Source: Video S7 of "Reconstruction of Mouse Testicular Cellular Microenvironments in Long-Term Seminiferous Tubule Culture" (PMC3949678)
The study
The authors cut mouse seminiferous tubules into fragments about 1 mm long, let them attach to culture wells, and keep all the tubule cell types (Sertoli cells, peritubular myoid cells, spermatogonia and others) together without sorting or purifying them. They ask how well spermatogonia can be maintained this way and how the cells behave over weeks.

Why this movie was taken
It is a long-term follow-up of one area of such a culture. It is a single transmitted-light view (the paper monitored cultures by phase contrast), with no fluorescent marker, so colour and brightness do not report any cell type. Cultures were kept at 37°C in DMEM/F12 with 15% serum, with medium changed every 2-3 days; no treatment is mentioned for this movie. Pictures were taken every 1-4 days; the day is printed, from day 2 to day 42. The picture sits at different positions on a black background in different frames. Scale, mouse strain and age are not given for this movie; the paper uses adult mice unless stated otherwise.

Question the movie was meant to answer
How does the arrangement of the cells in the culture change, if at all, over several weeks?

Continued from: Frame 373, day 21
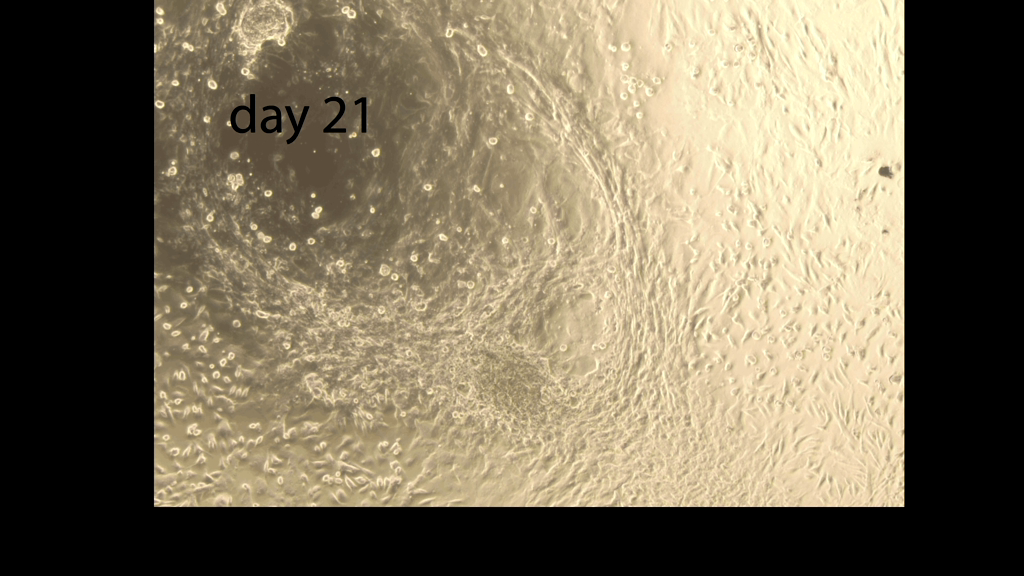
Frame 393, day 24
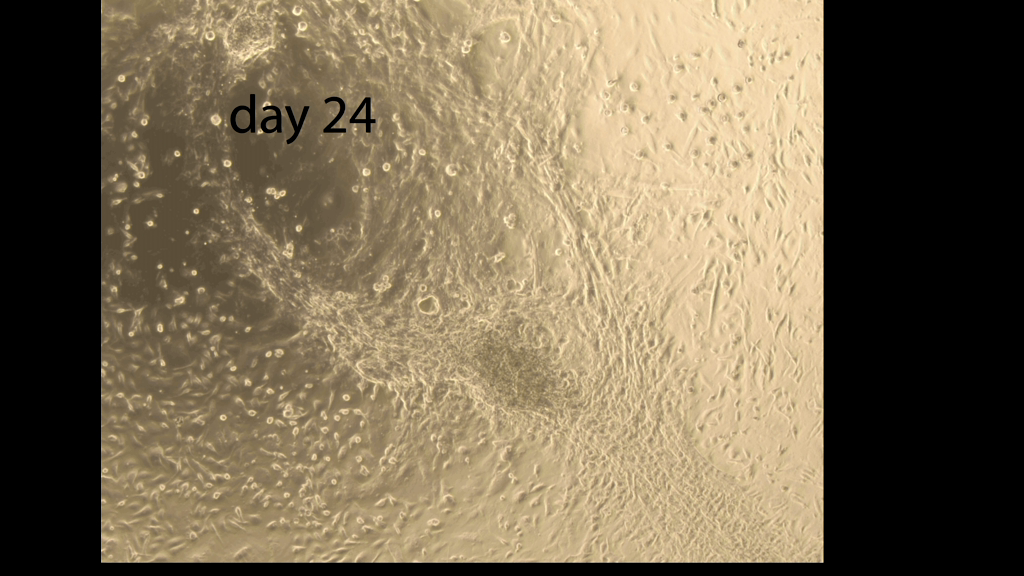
The somatic sheet is sorting into dense bands and sparse ground, with the large island as a junction. The curved cord on the flank, probably the one seen at day 21, has swung inward by more than half the width of the island's core and is looser along part of its length, so it is moving bodily toward the island rather than simply tightening or releasing. On the other side, the loose tissue between the island and the upper clump has drawn into a narrower, sharper-edged band, while a dense meshwork extends past the island away from the clump. Contractile cells, probably myoid, could be pulling along lines anchored at the island and gathering neighbours, which would draw both arms together. The island's granular core looks denser, as gathered cells would make it, though focus may contribute.

Outside the bands, spindles stand farther apart, and a distinct boundary now separates them from the meshwork. Inward migration, retraction or cell loss could explain this; the smooth ground may still hold very thin cells. The rounded patch beside the island has almost filled in. The upper clump has lost its sharp outline and appears joined to surrounding strands, so its cohesion was less stable than it seemed. No lumen is evident.

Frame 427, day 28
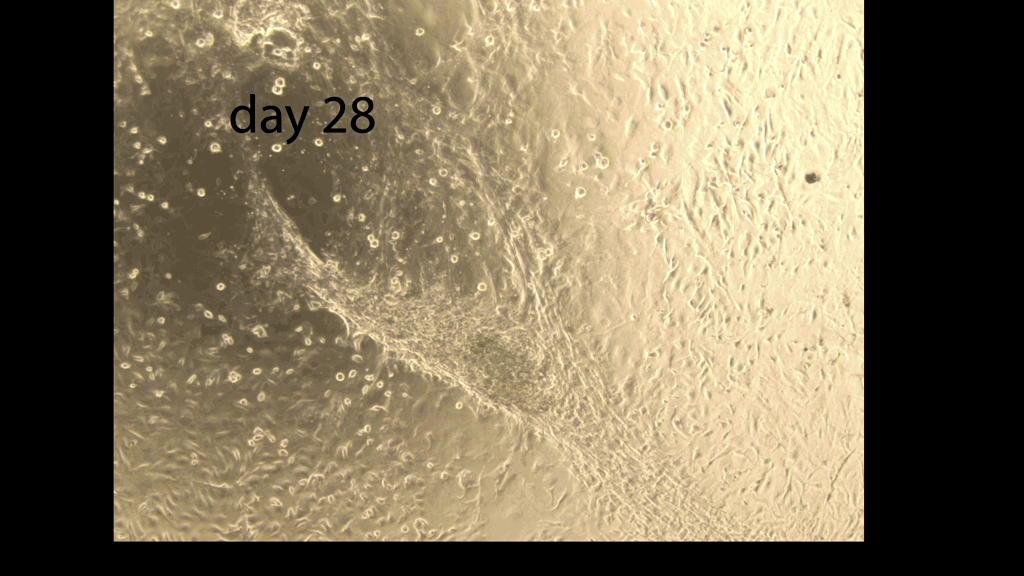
The somatic sheet is tightening its bands toward one taut cable through the large island. By day 26 the strand running up from the island had narrowed, and a rounded, smooth-rimmed opening had appeared just below the island. By day 28 that opening has lost its rim and sparse, flat cells lie over the site, yet the cable's lower margin stays sharp and nearly straight. Contractile cells, probably myoid, could be shortening along this free edge while others respread behind it, so local resealing no longer undoes the larger band.

The curved cord on the flank keeps swinging inward. Above the island, the gap between it and the main strand has shrunk by about a quarter since day 24, so the two arms are being drawn together, although a smooth and cellular zone still separates them. Beyond the island, the broad meshwork has become a narrower bundle of more parallel cells. Spindles now populate the flank more densely and blur its boundary with the bundle; migration and division are both possible over four days. The island's core looks paler, so the density seen at day 24 was not sustained, though focus may contribute. The upper clump was compact at day 26 but is now irregular, with gaps. The cable is persistent, but no lumen is evident.

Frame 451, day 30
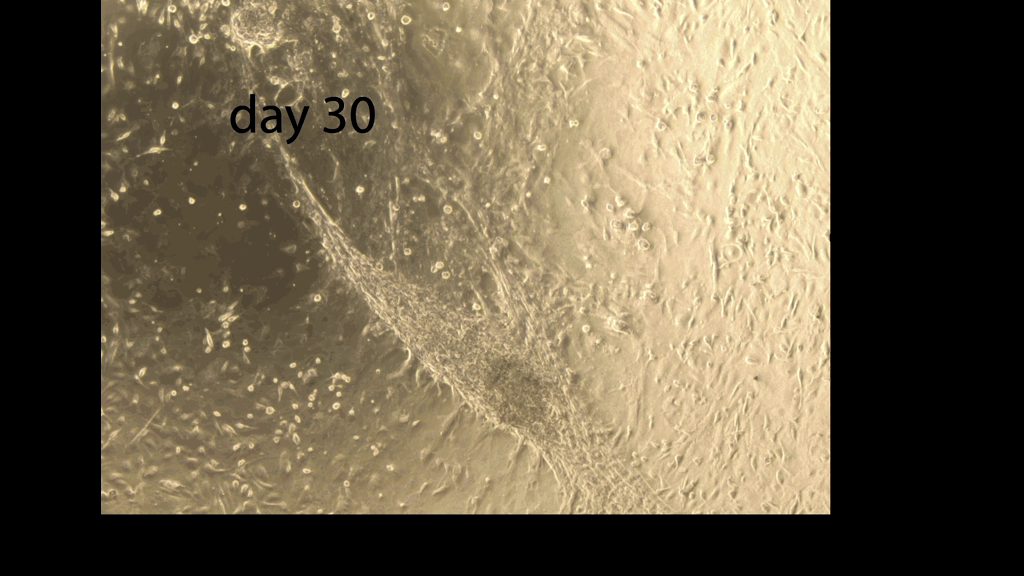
The somatic sheet is drawing its cable into a slimmer spindle, so the condensation seen at day 28 has continued rather than released. The loose granular wedge at the cable's upper end has become a narrow, tapering strand directed toward the upper clump, and the strand's sag toward the sparse ground is straightening. The flank cord has moved in again: above the island, the gap between the two arms has narrowed by about another third, and many parallel strands beside the island have thinned or merged into the cable's edge. Contractile cells, probably myoid, could be shortening between two anchors, the island and the clump, and sweeping loose neighbours into line. Short tethers along the lower margin suggest it is still pulling on attached cells.

The island's core looks denser again, as cells gathered inward would make it, though focus may contribute. The clump is once more a compact ball, so its gaps at day 28 were not the start of dispersal. Below the cable, spindles are sparser and more separate, through recruitment, retraction or loss. The flank remains populated. No lumen is evident.

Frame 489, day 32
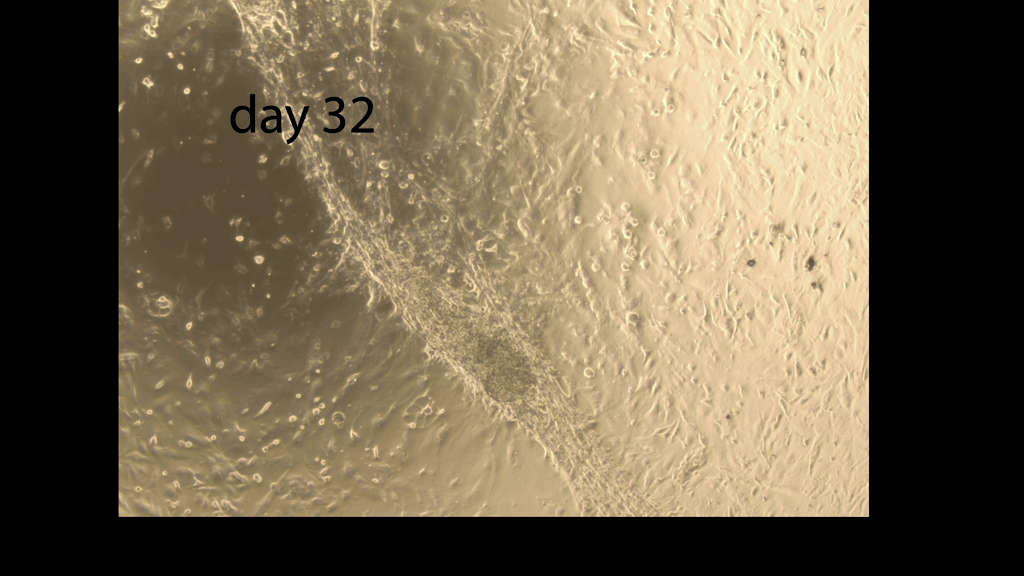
The somatic sheet is evening out its cable: the broad middle around the large island has slimmed while the thin upper strand has thickened with more granular cells. The island's core now sits as a compact oval flanked by nearly parallel bundles, and the fan beyond it has tightened too. Contractile cells, probably myoid, could be redistributing along the tension line and pulling flank strands in, so day 30's tapering did not continue. In the upper part, cells also fan out from the lower margin, either spreading outward or being drawn in.

The compact clump's lower part no longer appears where the cable meets it. Splayed strands lie there instead, so it may have been remodelled into the cable, though most of it would be out of view.

Below the cable, round cells are fewer, through respreading, death or washing away. A loose group of round cells persists on the flank, so loss is not uniform. No lumen is evident.

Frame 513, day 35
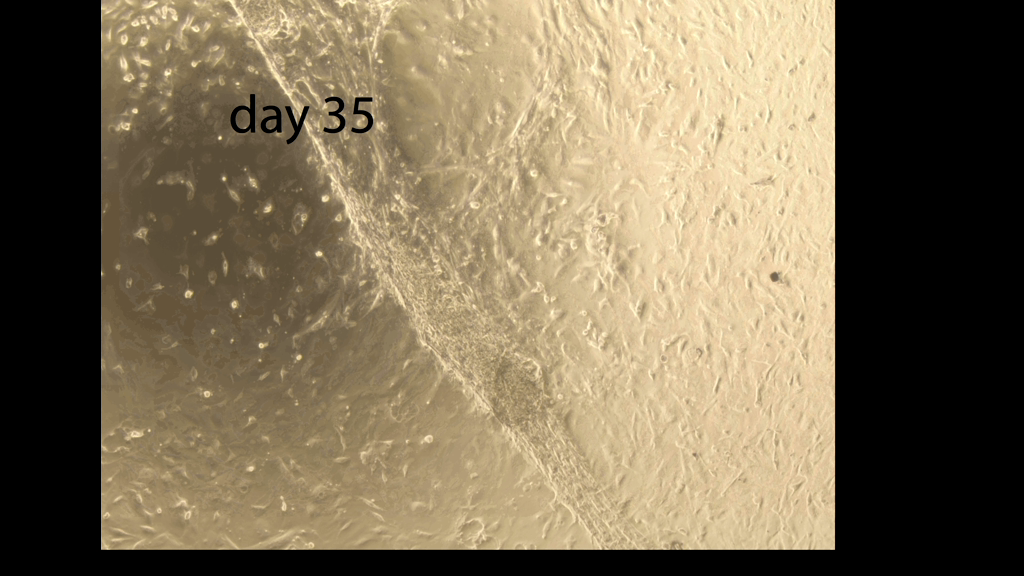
The somatic sheet is pulling its cable taut again. The lower margin of the upper strand, which was loose and frayed at day 32, has become a thin, nearly straight line, and the bundle beyond the large island has narrowed. Most cells that fanned from that margin have been drawn in or have let go, though a few tethers remain. Contractile cells, probably myoid, could be shortening along this free edge. The lower part of the upper clump is visible again as a rounded granular mass tucked against this line, so the clump was not dissolved into the cable as I supposed at day 32 and probably still serves as its second anchor.

The island's dense core now bulges from the flank side of the cable as a rounded knob, so unequal tension may be squeezing it sideways. Between the cable and an oblique strand on the flank, a smooth zone has become clearer and more sharply bounded, as if strands are gathering around an opening.

The loose round cells on the flank have given way to irregular clumps, some with processes, suggesting aggregation or reattachment. In the sparse ground below the cable, more short, separate cells have attached, while farther down round cells are fewer. No lumen is evident.

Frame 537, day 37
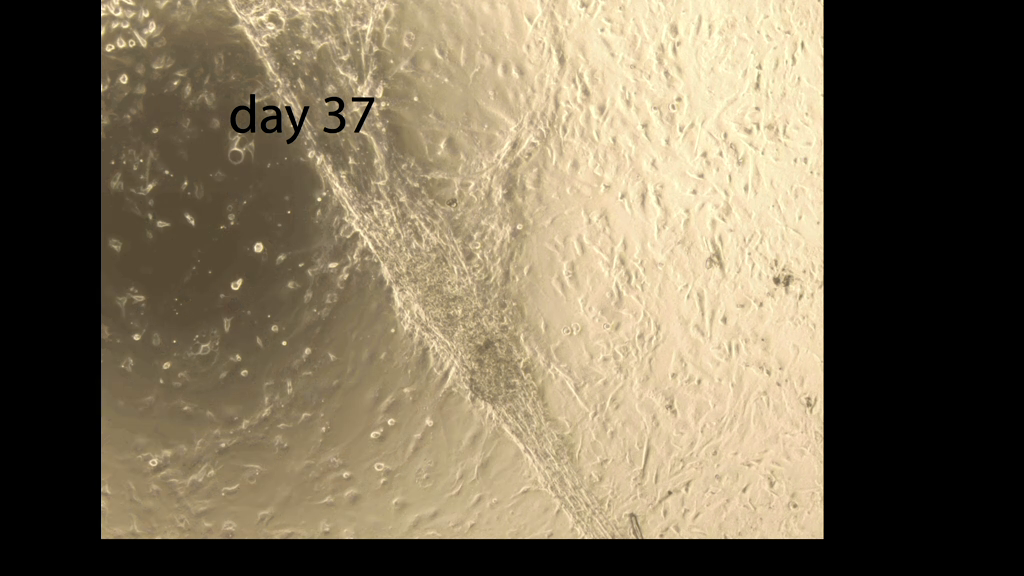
The somatic sheet is drawing the oblique flank strand into its cable, so the two now meet in a broad, forked junction just above the large island. Between the fork's arms, the smooth zone has become a curved opening with a thicker rim and elongated cells pointing toward it. Contractile cells, probably myoid, could be pulling along this rim and gathering neighbours, although migration could also thicken it.

The island's dense core no longer bulges as a knob but lies within the cable, so its sideways squeeze at day 35 was temporary. The cable's lower margin frays into short tethers near the island, while its far end stays narrow.

The irregular clumps nearest the cable on the flank have gone, leaving sparser ground; they were probably pulled in, dispersed or lost, so they were not lasting aggregates. Farther out, spindles remain dense. Dark clumps are more numerous there than at day 35, but similar ones were already present at day 32, so these perhaps dying cells or debris do not mark a new decline. No lumen is evident.

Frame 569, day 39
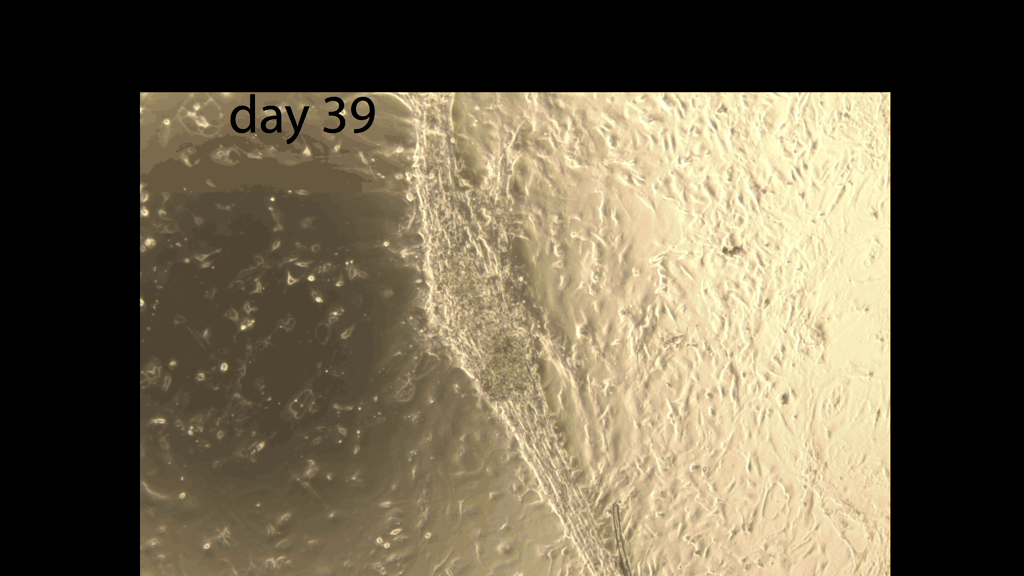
The somatic sheet has zipped much of its fork shut, and the cable has bent as the arms came together. The upper cable, nearly straight at day 37, now kinks at the large island and has swung well toward the flank. The oblique arm is reduced to a short stub beside it, and the curved opening between them has narrowed to a cleft. Contractile cells, probably myoid, could be shortening across the fork so that each arm draws the other in; partial release of the cable's distant anchor, out of view, could also let it swing. Elongated cells trailing sideways from its far margin look like tethers left on the ground it crossed.

The island and the narrow bundle beyond it have held their course, so they remain the firmer anchor. Short cells again populate the flank beside the cable, probably by migration, so the thinning at day 37 was temporary. Some dark clumps persist farther out. No lumen is evident.

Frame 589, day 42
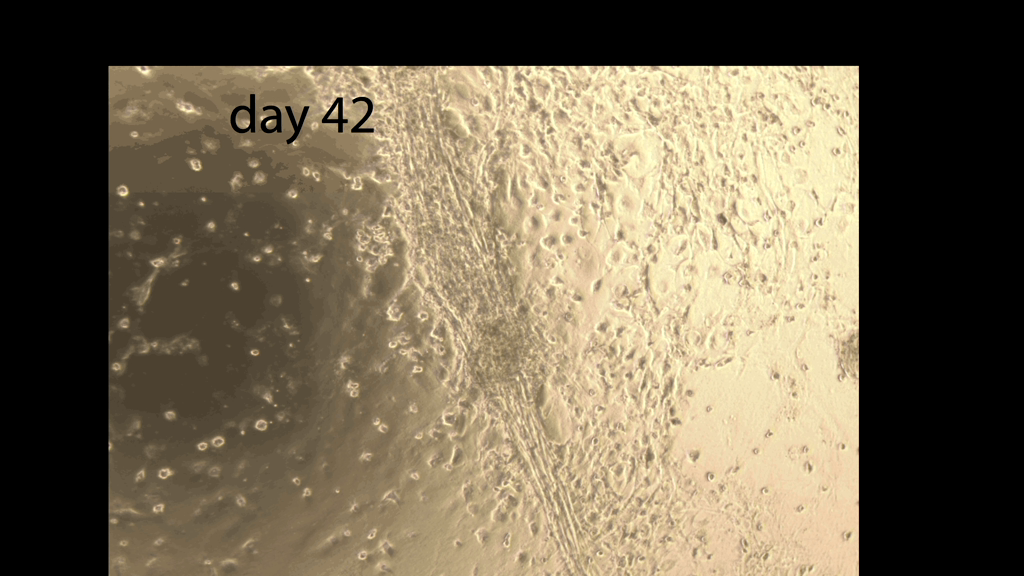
The somatic cells are losing their spread shape across the culture, and the sheet has come apart on the flank. Spindles that covered it at day 39 are now mostly short or rounded, with a few broad, flat cells among them. A large area of the lower flank is nearly bare behind a sharp edge, and a dense clump lies at its far side. Contracting cells probably tore loose and rolled the sheet up, though detachment during handling is possible. Such widespread rounding suggests weakened adhesion, perhaps from stress or death, or from cooling or handling before the picture.

The cable has broadened in its upper part, and its formerly taut margin frays into round cells, so tension along it has probably eased. The two arms remain joined above the large island, and their cleft persists only as a short notch higher up. The island and the straight bundle beyond it persist. Over six weeks, scattered fragments have thus become an anchored cable that still shows no lumen, so it is not demonstrably a rebuilt tubule.

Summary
A seminiferous tubule keeps its shape because peritubular cells and a basement membrane contain Sertoli and germ cells. Cutting it opens that containment, so adhesion to the dish, cell-cell cohesion and contraction can rearrange the tissue. At day 2 the culture held separate, dense fragments and many loose round cells on mostly bare substrate. By day 3 somatic cells, probably including myoid cells, had spread outward, and by day 6 the fragments had thinned and most loose cells had gone. From days 7 to 18 the sheet repeatedly opened and resealed, often within one or two days, and a brief opening appeared again at day 26. From day 18 cells gathered into a curved band on the flank, which tightened by day 21. From day 24 this cord swung inward while the strand between the large island and the upper fragment's remnant narrowed and straightened; the gap between these two arms about halved by day 30, leaving a straighter cable through the island. The cable kept changing width and course, and a remaining fork above the island closed further by day 39. By day 42 many surrounding cells had shortened or rounded and part of the flank was nearly bare, but the cable persisted.

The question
The arrangement changes greatly and in stages: separate fragments (day 2), a spread, aligned layer with transient openings (days 6-18), a curved band around the island (days 18-21), then converging strands and an anchored cable between sparser territories (days 24-42). Days 2, 9, 21, 30 and 42 show this best. The movie answers clearly that cells rearrange, but only partly how. Cell types are unmarked, pictures are days apart, and the view shifts, so migration, division, loss and contraction cannot be fully separated. It shows one area of one culture, although the study's eight-week follow-up (Video S1) also ends with a cable running through surviving dense masses. No lumen is demonstrable, so the cable cannot be called a rebuilt tubule, and spermatogonial maintenance cannot be judged.

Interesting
1. The sheet opened and resealed within one or two days (days 7-10, 14-15, 17-18 and 26-28). Contraction briefly exceeding adhesion is the likeliest cause. Another culture of the study, filmed every 20 minutes (Video S2), shows a rimmed opening widening within hours and a second one forming and refilling within about a day, so frequent medium changes are not needed to explain every tear. Angiotensin II shifted cells within minutes in Video S5, while a vehicle-treated culture stayed nearly still (Video S6), so contractile cells are probably present; in the mouse testis, peritubular cells do contract and move sperm [PMC7840184]. Hourly imaging with low-dose blebbistatin would test whether contraction opens the sheet here.

2. The cable runs between two survivors of the original tissue: the large island and a clump that can be followed back to the upper tubule fragment. Both may be mechanical anchors holding Sertoli cells and matrix. Their persistence is well supported, the clump's origin fairly well, and their composition is a guess. Staining for SOX9, smooth muscle actin, laminin and a germ-cell marker, with confocal sections for a lumen, would identify them; laser-cutting the cable would reveal tension through recoil.

3. Many surrounding cells rounded by day 42 while the cable persisted. Cable cells may be protected by neighbours or matrix, but cooling, handling or general decline are alternatives, and one time point leaves confidence low. Viability and caspase staining, with continued imaging in replicate cultures at stable temperature, would separate these.

